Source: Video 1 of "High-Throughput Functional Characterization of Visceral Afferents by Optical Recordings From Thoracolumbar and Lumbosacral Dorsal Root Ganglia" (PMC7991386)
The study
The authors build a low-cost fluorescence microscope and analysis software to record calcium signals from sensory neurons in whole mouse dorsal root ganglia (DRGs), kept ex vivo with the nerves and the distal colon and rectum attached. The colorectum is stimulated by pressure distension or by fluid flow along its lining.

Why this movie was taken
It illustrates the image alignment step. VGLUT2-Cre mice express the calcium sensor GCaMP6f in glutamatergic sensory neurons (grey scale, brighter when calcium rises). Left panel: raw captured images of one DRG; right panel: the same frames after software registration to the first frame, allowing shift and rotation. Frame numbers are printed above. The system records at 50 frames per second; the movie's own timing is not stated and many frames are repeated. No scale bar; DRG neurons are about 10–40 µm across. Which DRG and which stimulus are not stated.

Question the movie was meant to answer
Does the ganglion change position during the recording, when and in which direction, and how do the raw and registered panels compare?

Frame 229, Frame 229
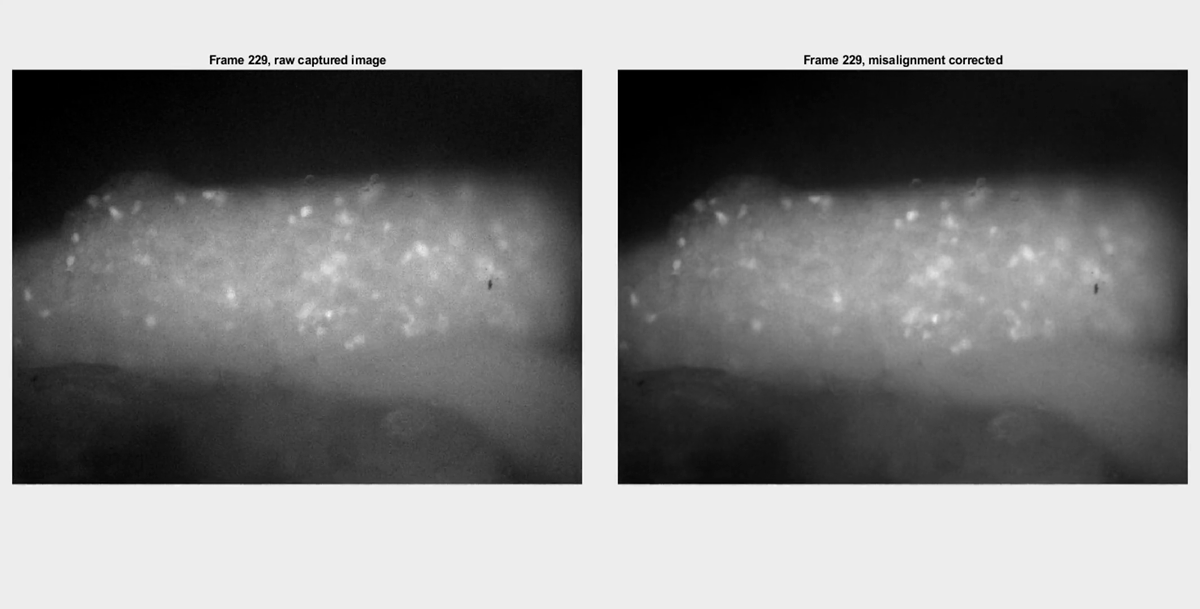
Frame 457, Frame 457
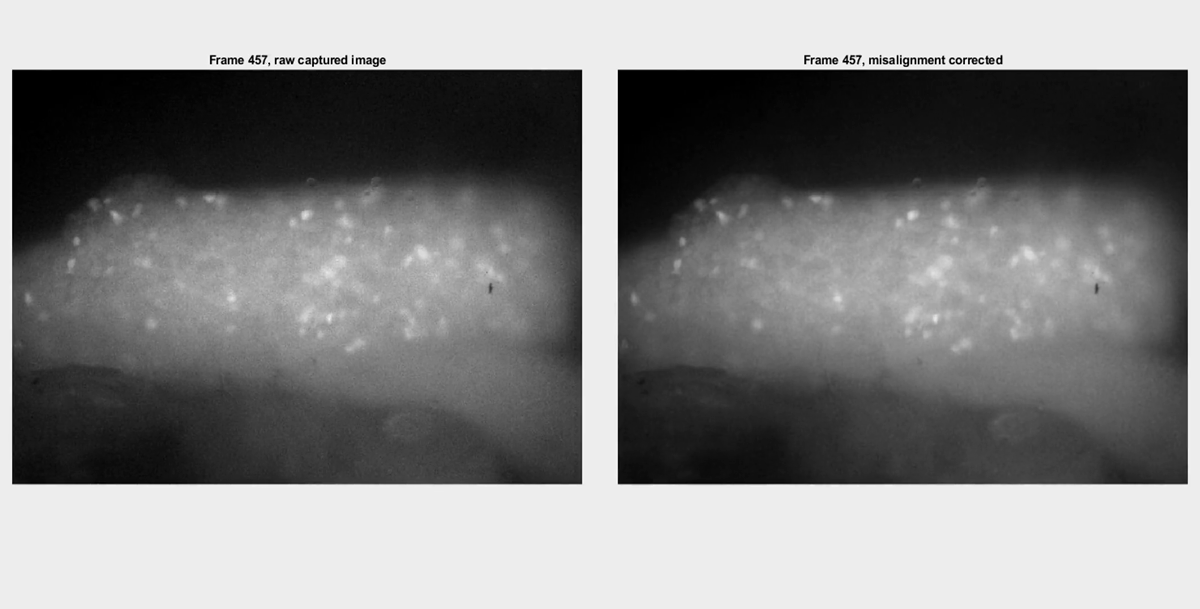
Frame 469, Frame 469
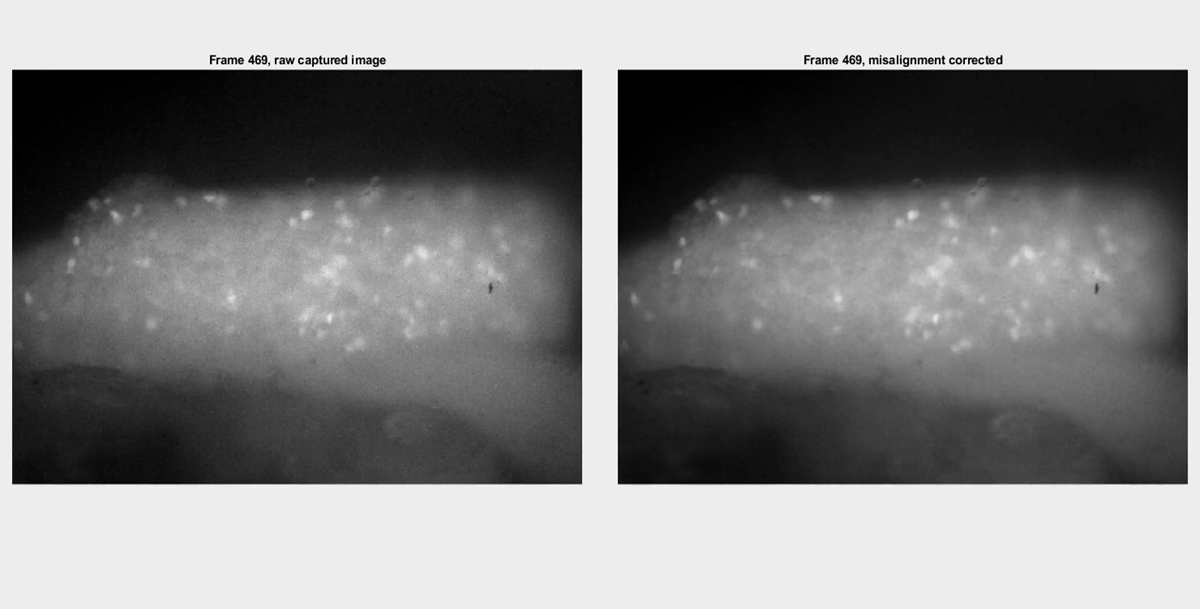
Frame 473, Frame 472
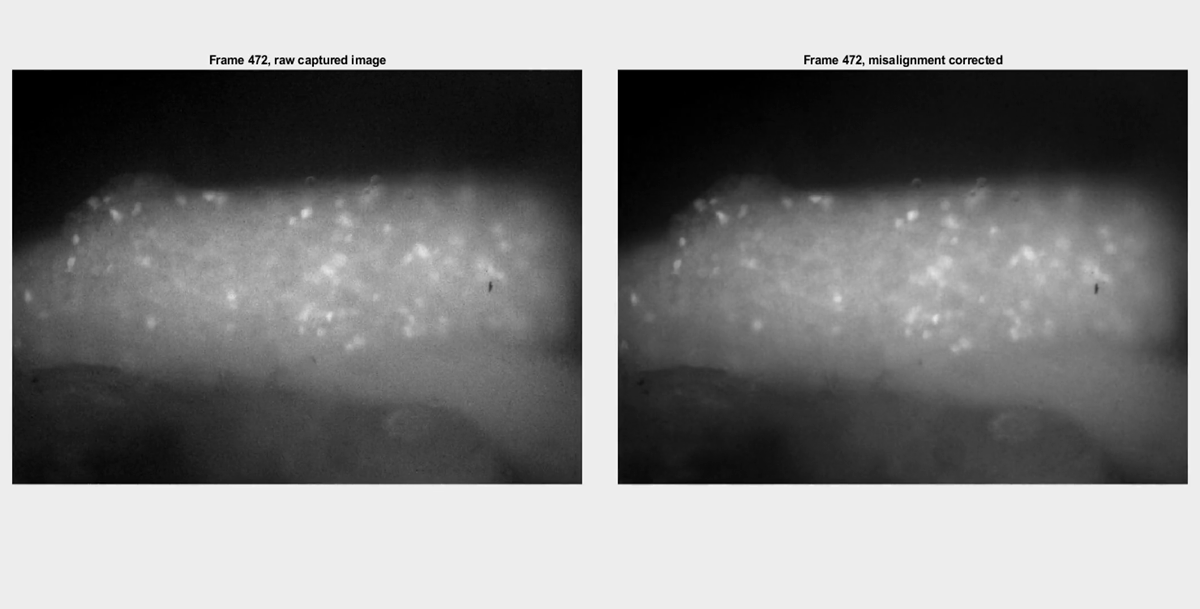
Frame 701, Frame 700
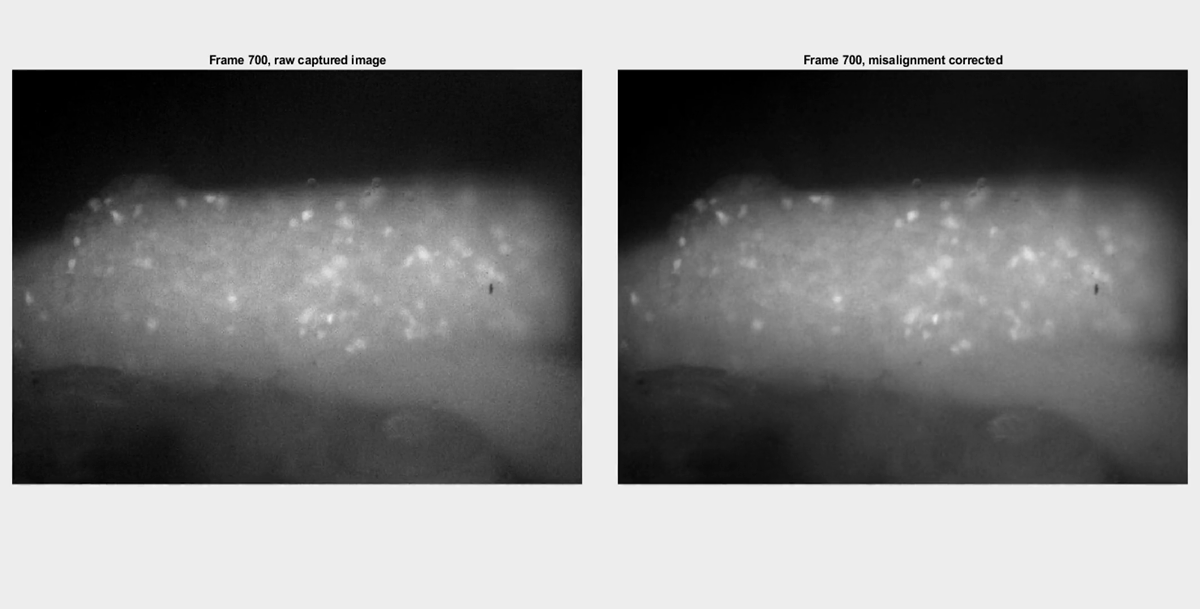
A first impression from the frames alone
All eight load onsets and releases fall close to one time grid of about 97 frames. The logged onsets (about 88, 470, 1050, 1244) and releases (about 380, 768, 1148, 1540) look irregular. Measured from frame 88 in units of about 97 frames, they fall near 0, 3, 4, 7, 10, 11, 12 and 15. The residuals are only a few frames, comparable to the display step of three frames. Loads therefore last 3, 3, 1 and 3 units, with gaps of 1, 3 and 1. At 50 frames per second one unit is about 1.94 s. Gut muscle, drifting tissue or accidental bumps should not be quantised like this. The pattern suggests a clocked valve or a program with unequal steps, and it weakens the earlier reading that irregular timing argues against a machine source. The event times are approximate and the unit was fitted afterwards, so chance is not excluded.

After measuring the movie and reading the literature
Ganglion jumps follow the gut-pressure valve clock
In one recording, seven of the ganglion's eight sudden shifts fit four equal, regularly repeated pressure steps like those the authors deliver to the attached bowel by computer, while the third shift begins about two-thirds of a step late for an unknown reason.

The attached bowel is filled in steps by a machine, and in this one recording the ganglion shifts in time with such steps. The first reader saw that the shifts fall on one time grid. That holds. The reading that the program has unequal steps is not the best one. No valve log or pressure trace is available, so the cause remains inferred.

I tracked the raw panel by sub-pixel correlation and let a detector find abrupt changes without prior times. It found eight, near frames 86.5, 377, 467.5, 766.5, 1051.5, 1147.5, 1244 and 1537.5. The same eight appear in vertical position at 5, 6 and 8 SD; the weaker horizontal signal gives seven at 6 SD. A 96.75-frame unit fits 8 of 8, RMS 3 frames; 0 of 5,000 random sets matched, and no other period from 60 to 400 frames comes close.

A simpler source fits 7 of 8: four equal pulses of about 293 frames repeating every 386. Because on and off times are near 3:1, a quarter-period unit organises everything. With any one edge left free, 0.0001 of random sets fit as well, and only 0.8% of arrangements already on a 97-frame grid do. The three whole pulses are not perfectly equal: 290.5, 299 and 293.5 frames. The outlier is the third onset, due near 857, seen at 1051.5. At 857 there is no upward step (-0.12 px, against +1.42 and +2.60 px at the first two onsets).

The paper supplies the machine: 15, 30, 45 and 60 mmHg columns behind an in-flow valve (Figure 2A), 5-s steps run from the camera's own program, and four equal pulses drawn in Figure 6A. Figure 3C appears to plot this recording and calls it a distension protocol. An earlier study from the group used the same columns and step length. One mismatch stands: 293 frames is 5.9 s at 50 frames per second.

So a clocked source is supported. Unequal commands are less likely but not excluded, since the late onset also sits on the grid; a free edge would do so about 8% of the time. A late third load is my preferred reading, whether from slow filling, a bubble, a sticking valve, slack nerve or gut tone. None of these was tested. A slow rise began near 880, but similar waves occur elsewhere, and spot calcium could not tell when pressure rose.

The program and the displacement are already published. What is left is one unexplained delay in one recording.

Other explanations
(1) Program or manual command with a late or short third step (the first reader's 3, 3, 1, 3 units). For: 8 of 8 edges fit the grid, including the third onset at 2.02 units after 857, and nothing moved at 857. Against: the paper describes and draws equal steps; only 0.8% of arrangements on the grid would resemble four equal pulses with one free edge; a single free edge lands within 4 frames of the grid about 8% of the time by chance. About 0.1. (2) Within the best explanation, the reason for the late load is untested: bubble, kink, slow fill, sticking valve, slack nerve or gut tone. A slow rise from about 880 to 1045 (-0.8 to +3 px) would suit slow filling, but similar slow waves occur at 100-300 and 1640-1800. (3) Gut contractions, bumps or drift set all the timing. Against: evenly spaced releases, abrupt edges. About 0.03. (4) Chance fit of a unit chosen afterwards: below 0.01. (5) Display or registration artefact: the edges are in the raw panel, in both image halves, and in published Figure 3C. Below 0.01.

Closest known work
PMC7991386 (source, opened) is nearest: same four-step program, valve control, and a plot of this displacement. Left as new: only the edge times and the unremarked late third onset in one recording. PMC6513768 (passages opened): same group, same columns and 5-s steps with computer-controlled valves in mouse colorectum-DRG; different microscope, and no displacement timing in the passages read. PMC3791392 (seen in search only, not opened): stretch-activated firing of afferent endings in mouse colon; not ganglion movement.

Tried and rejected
Hidden onset at 857: the blind detector saw nothing, but injected steps show it misses those of 0.6 px or less; the local step fit, which gives the right sign at the eight seen edges, gives no upward step there. Spot brightness after re-registration: no population response at 857 (median 0.000, SD 0.041; quiet windows 0.049), but medians at onsets 1 and 2 are also small (-0.006, +0.026) and those at 1051 and 1244 are dominated by motion (SD 0.163, 0.247), so it cannot say when pressure rose. A first spot analysis was dropped because near-zero baselines inflated ratios. Edge count depends on threshold and axis: the eight are stable in dy at 5-8 SD but not in dx, where the two small releases (377, 767) are weak. Absolute seconds were not used, because 293 frames at 50 per second is not 5 s. Figure 4B was not counted as a repeat.

